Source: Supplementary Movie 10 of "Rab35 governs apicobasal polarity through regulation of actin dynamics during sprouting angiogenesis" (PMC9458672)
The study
The authors ask what Rab35, a membrane trafficking protein, does in human umbilical vein endothelial cells (HUVECs) and in zebrafish vessels, including how it relates to the actin cytoskeleton.

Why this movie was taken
It is a live two-dimensional HUVEC culture expressing GFP-Rab35 (green), mCherry-Arp2 (red; Arp2 is part of the machinery that makes branched actin) and mito-LAMA, a GFP-binding nanobody anchored on mitochondria. The nanobody is designed to hold GFP-tagged protein at mitochondria and to let go of it when the drug trimethoprim (TMP) is added. Overlap of green and red appears yellow. No knockdown is mentioned for this cell. It is a single panel with a printed clock running from 0 to 555 sec over 112 frames, so about 5 s apart; a "+TMP" label is printed once the drug is present. No scale bar is visible in the frames provided.

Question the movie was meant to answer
Where is Rab35 in the cell before and after TMP, and how does its distribution compare with that of Arp2 over time?

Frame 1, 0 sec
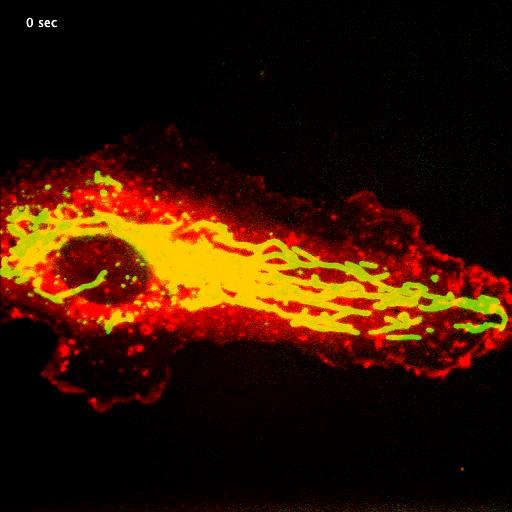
This endothelial cell has most of its visible Rab35 locked on its mitochondria, away from the plasma membrane and endosomes where this GTPase normally works. In other cells, GTP-bound Rab35 sits on those membranes through its lipid-modified tail, recruits effectors, and influences recycling and cortical actin. Arp2, as part of the Arp2/3 complex, nucleates branches on existing filaments, and the resulting network pushes the cell edge outward. TMP should loosen the nanobody's grip, so the experiment asks where freed Rab35 goes and whether it reaches Arp2-rich sites.

No TMP label is present yet, and the trap looks effective: GFP-Rab35 outlines threadlike mitochondria packed beside the nucleus and running along the long cell extension, with shorter pieces and dots around the nucleus. Arp2 is enriched at the ruffled margin of the extension and along the rim of a broad protrusion below the nucleus, and it also forms cytoplasmic puncta. Those edges show almost no Rab35, so Arp2 can occupy them while most Rab35 is held elsewhere, although a small untrapped pool could escape detection. The strong overlap beside the nucleus is weak evidence for association, because the signal is saturated there and the cell is probably thick.

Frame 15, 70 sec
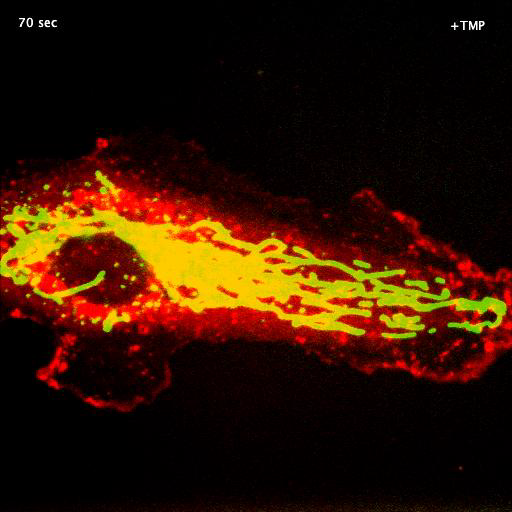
The nanobody still holds most Rab35 on mitochondria shortly after TMP arrives. The label first appears at 55 sec, so the drug has had at most about 20 s to enter the cell and loosen the trap. Rab35 still outlines sharp mitochondrial threads, with no clear signal at the cell edge or rise in the cytoplasm. The dense mass beside the nucleus now resolves slightly better into separate threads because Arp2 signal falls there while Rab35 signal barely changes. That fall began before TMP, so bleaching is the likelier cause and it is not evidence of early release.

The Arp2 network, meanwhile, keeps remodelling. Along the lower tip of the extension, the knobbly Arp2 margin becomes a smoother, continuous curved band, probably a lamellipodium or ruffle being rebuilt by branched actin assembly. The opposite margin was already rearranging before TMP, with Arp2 gathering into short bright stretches, and a compact Arp2 cluster forms on the margin above the nucleus by about 60 sec. This turnover therefore does not require bulk release of Rab35, and it sets the baseline for judging later edge changes.

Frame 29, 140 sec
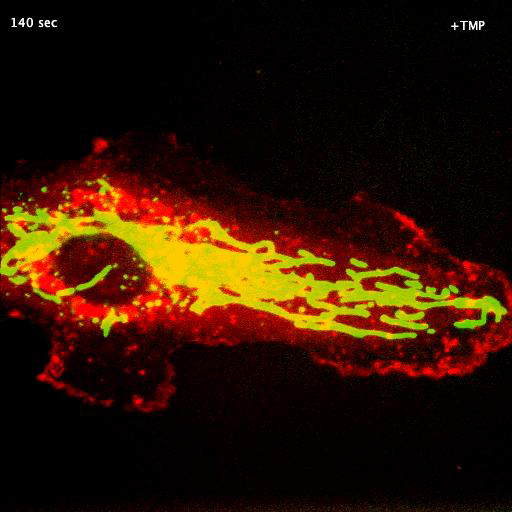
Rab35 remains captured on mitochondria 80 to 95 s after TMP appears, with no detectable pool at the Arp2-rich edges. The mitochondria keep sharp Rab35 outlines as they shift and bend, including the hooked threads near the extension tip. The mass beside the nucleus does not support early release: its overlap colour moves toward Rab35, whereas losing Rab35 would shift it toward Arp2. Falling mCherry signal, from bleaching or Arp2 redistribution, is more likely. Drug entry may be limiting, or freed Rab35 may be recaptured by excess nanobody; saturated signal could also hide a modest loss.

Arp2 continues to reorganise without visible Rab35 recruitment. Along the extension's lower side, the smooth band breaks into beads by about 95 s, then becomes a thicker, knobbly margin that bulges slightly outward farther back, probably through renewed branched-actin ruffling. The opposite margin loses Arp2 at its small peak but retains a short concentrated stretch. Below the nucleus, one corner of the protrusion pushes outward with Arp2 along its rim, so edge remodelling is local.

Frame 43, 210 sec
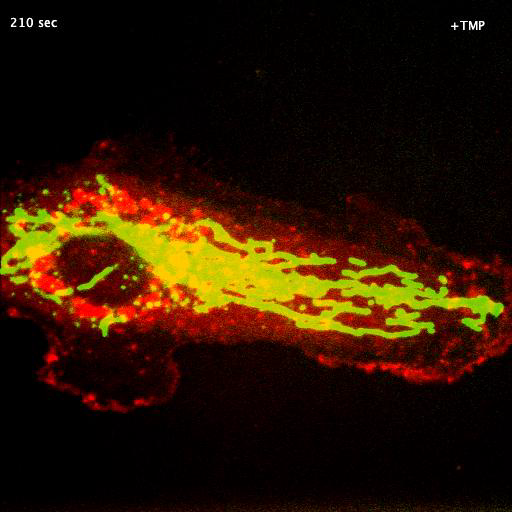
The nanobody begins to leak Rab35 late in this interval, although most stays on mitochondria and no Rab35 band has formed at the Arp2-rich edges. From about 185 to 190 sec, some 130 s after TMP appears, diffuse Rab35 rises above its earlier steady level along the upper side of the cell beside the nucleus and in the upper lobe of the extension, reaching about twice that level by 210 sec. The lower side of the extension and the protrusion below the nucleus have not yet followed, so freed Rab35 is first detectable close to the densest mitochondria. The delay probably combines drug entry with recapture by unoccupied nanobody. The mass beside the nucleus keeps shifting toward Rab35, again consistent with declining Arp2 signal.

Arp2 is lost from one side of the extension while persisting on the other. The concentrated stretch on the upper margin dwindles steadily, whereas the opposite knobbly margin first tightens into a narrow band, then bulges outward near the tip. Because that band stays bright, bleaching alone cannot explain the loss; probably branched actin is disassembling locally while assembly continues opposite. Below the nucleus, the protrusion becomes rounder, with Arp2 redistributing along its rim.

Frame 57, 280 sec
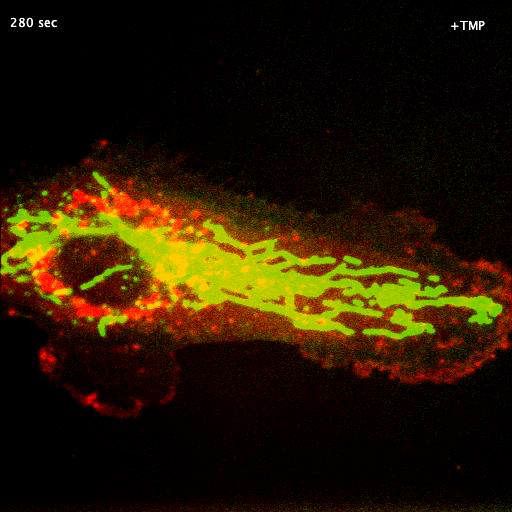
The nanobody is now clearly releasing Rab35, which spreads through the cell body and extension. The haze that began near 190 sec roughly doubles over this interval, filling the spaces between mitochondria and reaching both margins, clearest along the upper side beside the nucleus and the lower side of the extension. Fading mCherry could shift the tint but could not add this Rab35 signal. The haze could be cytosolic Rab35 or Rab35 already on plasma membrane; this view cannot separate them. The larger mitochondria remain saturated, so most Rab35 is probably still trapped.

The thin sheet above the nucleus is meanwhile drawing back, leaving fine spikes that are already faintly visible in the Arp2 channel by about 230 sec. They are probably retraction fibres left by the receding edge, and their appearance precedes clear Rab35 signal in them.

Arp2 does not yet have a matching Rab35 band. Its lower band on the extension smooths by about 245 sec, then becomes broader and knobbly, while a small lobe regrows on the upper margin, so the earlier loss there was temporary. This resembles the earlier ruffling and need not result from release. The protrusion below the nucleus still shows little Rab35 as its Arp2 rim breaks into patches.

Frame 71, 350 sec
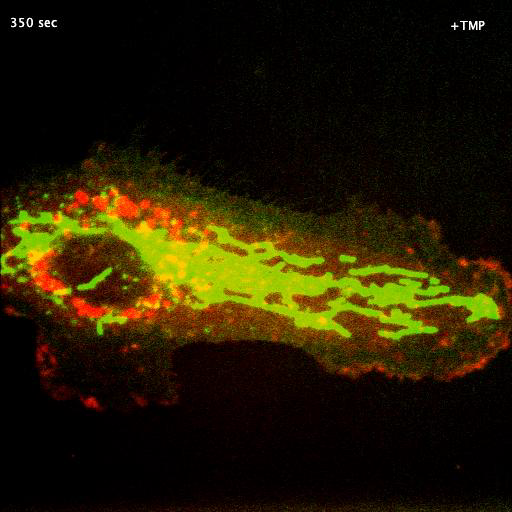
TMP is now freeing enough Rab35 to reach most of the cell's thin periphery. The haze builds gradually up to about 300 s after the drug appears, covering the upper margin beside the nucleus, the flanks of the extension and, from about 310 sec, the protrusion below the nucleus, where Rab35 was scarce. The spikes left above the nucleus now pick up Rab35. Signal this clear in such thin regions, while the nucleus stays darker, suggests that some Rab35 has joined the plasma membrane, though cytosolic protein could contribute. The larger mitochondria remain saturated, but some small unsaturated ones now stand out less from the haze, as expected if they are giving up Rab35.

Rab35 begins to concentrate where Arp2 is concentrated, though only faintly. Arp2 tightens into a smooth band along the extension's lower margin by about 305 sec, then becomes patchier, and a weak Rab35 rim now lies along it. A compact Arp2 patch at the bottom of the protrusion below the nucleus also gains Rab35 above the surrounding sheet. A thicker or folded edge could raise both proteins without any interaction. The upper lobe instead keeps only a small Arp2 cap as Rab35 spreads through it, and the protrusion flattens and draws back slightly, its Arp2 rim fragmenting. Arrival of Rab35 therefore does not coincide with uniform Arp2 gain.

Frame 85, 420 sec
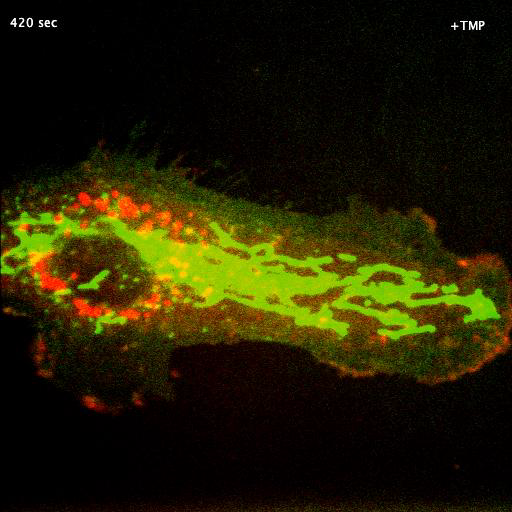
TMP keeps releasing Rab35, which now fills the cell's thin sheets, probably in part by joining plasma membrane. The haze strengthens gradually along the extension's flanks and in the protrusion below the nucleus, and the fine spikes above the nucleus stand out more clearly in Rab35. These spikes, probably retraction fibres left as the sheet there drew back, hold little cytoplasm, which favours a membrane-bound pool without proving one. The larger mitochondria remain saturated while bending and rearranging, but the saturated area shrinks and some small mitochondria fade, so part of the trapped pool is leaving while much is still bound or being recaptured.

Rab35 now shows local enrichment at Arp2-rich edges on top of its broad sheet. A thin Rab35 rim follows the Arp2 margin of the extension's lower tip, about a third above the neighbouring sheet by 420 sec. Below the nucleus, separate Arp2 patches on the rim, especially one at the bottom, hold Rab35 spots clearly above the sheet. Before release these same edges were rich in Arp2 but nearly free of Rab35, so the signal is not simply Arp2 leaking between channels. It could reflect recruitment to branched actin, or extra membrane in a ruffle or fold. Arp2 itself dims, by bleaching or dispersal: along the extension's lower margin it narrows from knobbly patches to a thin, smoother rim, a small cap persists on the upper lobe, and the rim below the nucleus keeps fragmenting. Shared enrichment therefore does not show that Rab35 recruits Arp2.

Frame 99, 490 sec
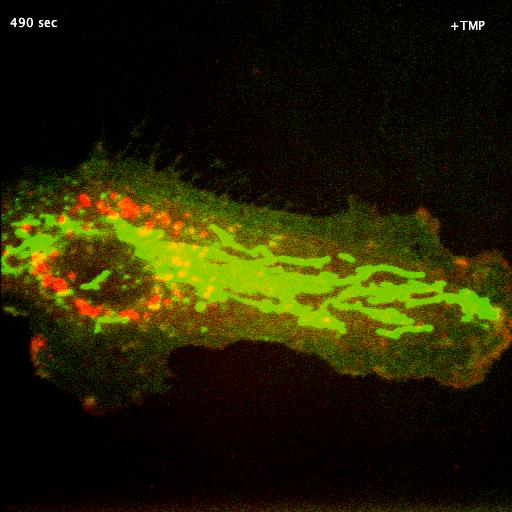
TMP continues to free Rab35, and the released pool now forms a band with Arp2 at an actively moving edge. The Rab35 haze strengthens modestly through the extension and more strongly in the protrusion below the nucleus. The larger mitochondria remain saturated and the smaller ones are weaker than before, so the trap is partly emptied.

At the extension's lower tip, Arp2 spreads from a thin rim into a broader band by about 455 sec, and the corner then bulges outward. This is probably a new branched-actin ruffle or lamellipodium. Rab35 concentrates in the same band from about 435 sec and reaches roughly one and a half times the neighbouring sheet at 455 to 465 sec. A thickened or folded edge would raise both proteins without any interaction, and similar bulges formed before release was detectable. A small brightening of the whole image at 455 sec cannot explain the band, which is already visible.

Below the nucleus, a flank patch brightens in both proteins and the bottom patch keeps gaining Rab35 while its Arp2 weakens; the opposite corner draws back as its Arp2 patches disappear. Farther back along the extension's lower margin, Arp2 fades while Rab35 persists. The two therefore share certain edge sites, but Rab35 arrival alone does not determine where Arp2 accumulates.

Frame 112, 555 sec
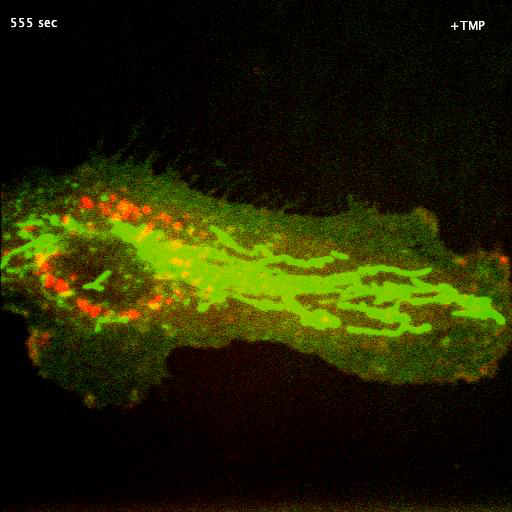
TMP has put more Rab35 into the cell's thin sheets by the end of the movie, yet the shared Rab35-Arp2 band at the extension's lower tip does not last. Arp2 disperses from it within about 30 s, leaving small patches, and the Rab35 band fades into the surrounding sheet over the same period, from about 1.4 to 1.2 times the sheet level. The corner draws in slightly as the margin behind it fills out into a smoother curve, probably as one branched-actin ruffle disassembles and the edge relaxes. The two signals thus rise and fall together here, as expected either from Rab35 binding at branched actin or from membrane thickening in a ruffle. Rab35 in the sheet is not sufficient to hold Arp2 there.

Below the nucleus the shared sites are longer lived. The protrusion rounds out and its flank Arp2 patch dims, but Rab35 becomes more concentrated there, and a bottom spot keeps Rab35 at least three times the nearby sheet; a second bottom spot gains Rab35 late. Arp2 also gathers at a compact spot on the opposite side of the extension tip by about 520 sec, with only slight extra Rab35. Most perinuclear Arp2 puncta still lack comparable Rab35.

The larger mitochondria remain saturated while smaller ones have weakened, so release is partial. Freed Rab35 reaches Arp2-containing edges as a broad sheet plus local enrichments, some transient and some lasting minutes; neither recruitment nor direct binding is established.

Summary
This endothelial cell starts with most visible Rab35 held on mitochondria by the nanobody, while Arp2 marks ruffled edges and cytoplasmic puncta. TMP, labelled from 55 sec, is designed to loosen that hold. Release is slow: Rab35 stays on mitochondria through 140 sec, diffuse signal first rises beside the nucleus and in the upper lobe near 185 to 190 sec, then in the lower extension near 215 sec and below the nucleus near 310 sec. By 350 to 420 sec Rab35 reaches the thin margins and fine peripheral spikes, probably partly by joining plasma membrane. It strengthens further to 555 sec. Some small mitochondria weaken and the saturated mitochondrial area shrinks by about a quarter from 210 to 555 sec, though bleaching may contribute; large mitochondria stay saturated, so release is partial.

Arp2-rich edges remodel throughout, including before detectable release, probably as branched actin assembles and disassembles locally. Rab35 gathers at some of these sites: faintly along the extension tip from about 350 sec, as a clear shared band at 435 to 490 sec, and in rim patches below the nucleus from about 350 sec to the end. The tip band loses Arp2 and Rab35 together within about 30 s. By the end, edge Arp2 is reduced to small patches on smoother margins; bleaching probably contributes, but uneven local changes show that Arp2 also redistributes.

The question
The movie answers it largely, for one cell. Before TMP, Rab35 is mainly mitochondrial (0 sec), and Arp2-rich edges contain almost none. After TMP, Rab35 spreads through the cytoplasm or plasma membrane to those edges (280, 420 and 555 sec), while much stays mitochondrial.

Its distribution then matches Arp2 only in part. Rab35 forms a broad sheet, with added enrichment at Arp2-rich edge sites: roughly one and a half times the sheet in the tip band at 455 to 465 sec, and at least three times in a bottom patch below the nucleus by 490 to 555 sec. Those edges had Arp2 but almost no Rab35 before release, so simple leakage between channels does not explain it. Elsewhere Arp2 fades while Rab35 persists, and most perinuclear Arp2 puncta lack comparable Rab35. Recruitment or binding is not shown, because folded or thick edges would raise both. Saturation, falling mCherry signal, a single cell and no vehicle or GFP-only control limit the comparison.

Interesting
1. Edges become smoother and lose Arp2 as Rab35 spreads (280 to 555 sec). Freed Rab35 might restrain branched actin, or bleaching and drug effects might explain it. Edge Arp2 also falls late in the paper's DENND1c-knockdown release movie, while its movie of untrapped GFP-Rab35 shows free Rab35 coexisting with Arp2-rich ruffles before CK-666. Confidence in a causal link is low. Compare GFP-only, vehicle and inactive-Rab35 cells, tracking edge motion with an actin marker.

2. Perinuclear Arp2 puncta persist while edge Arp2 fades. They could be endosomes, where WASH activates Arp2/3 in other cells (PMC3380866), or mCherry accumulated in lysosomes. The persistence is clear; their identity is unknown. Label WASH, EEA1 and LAMP1, and test sensitivity to the Arp2/3 inhibitor CK-666.

3. The thin sheet above the nucleus draws back, chiefly before 300 sec, leaving fine spikes that are faint in the Arp2 channel by about 230 sec and later fill with Rab35. They are therefore probably retraction fibres that existed before Rab35 lit them, not protrusions made by it. Confidence is good that Rab35 enters them, low about any role. Use a membrane dye with integrin and fascin markers, and a Rab35 mutant lacking its lipid tail.

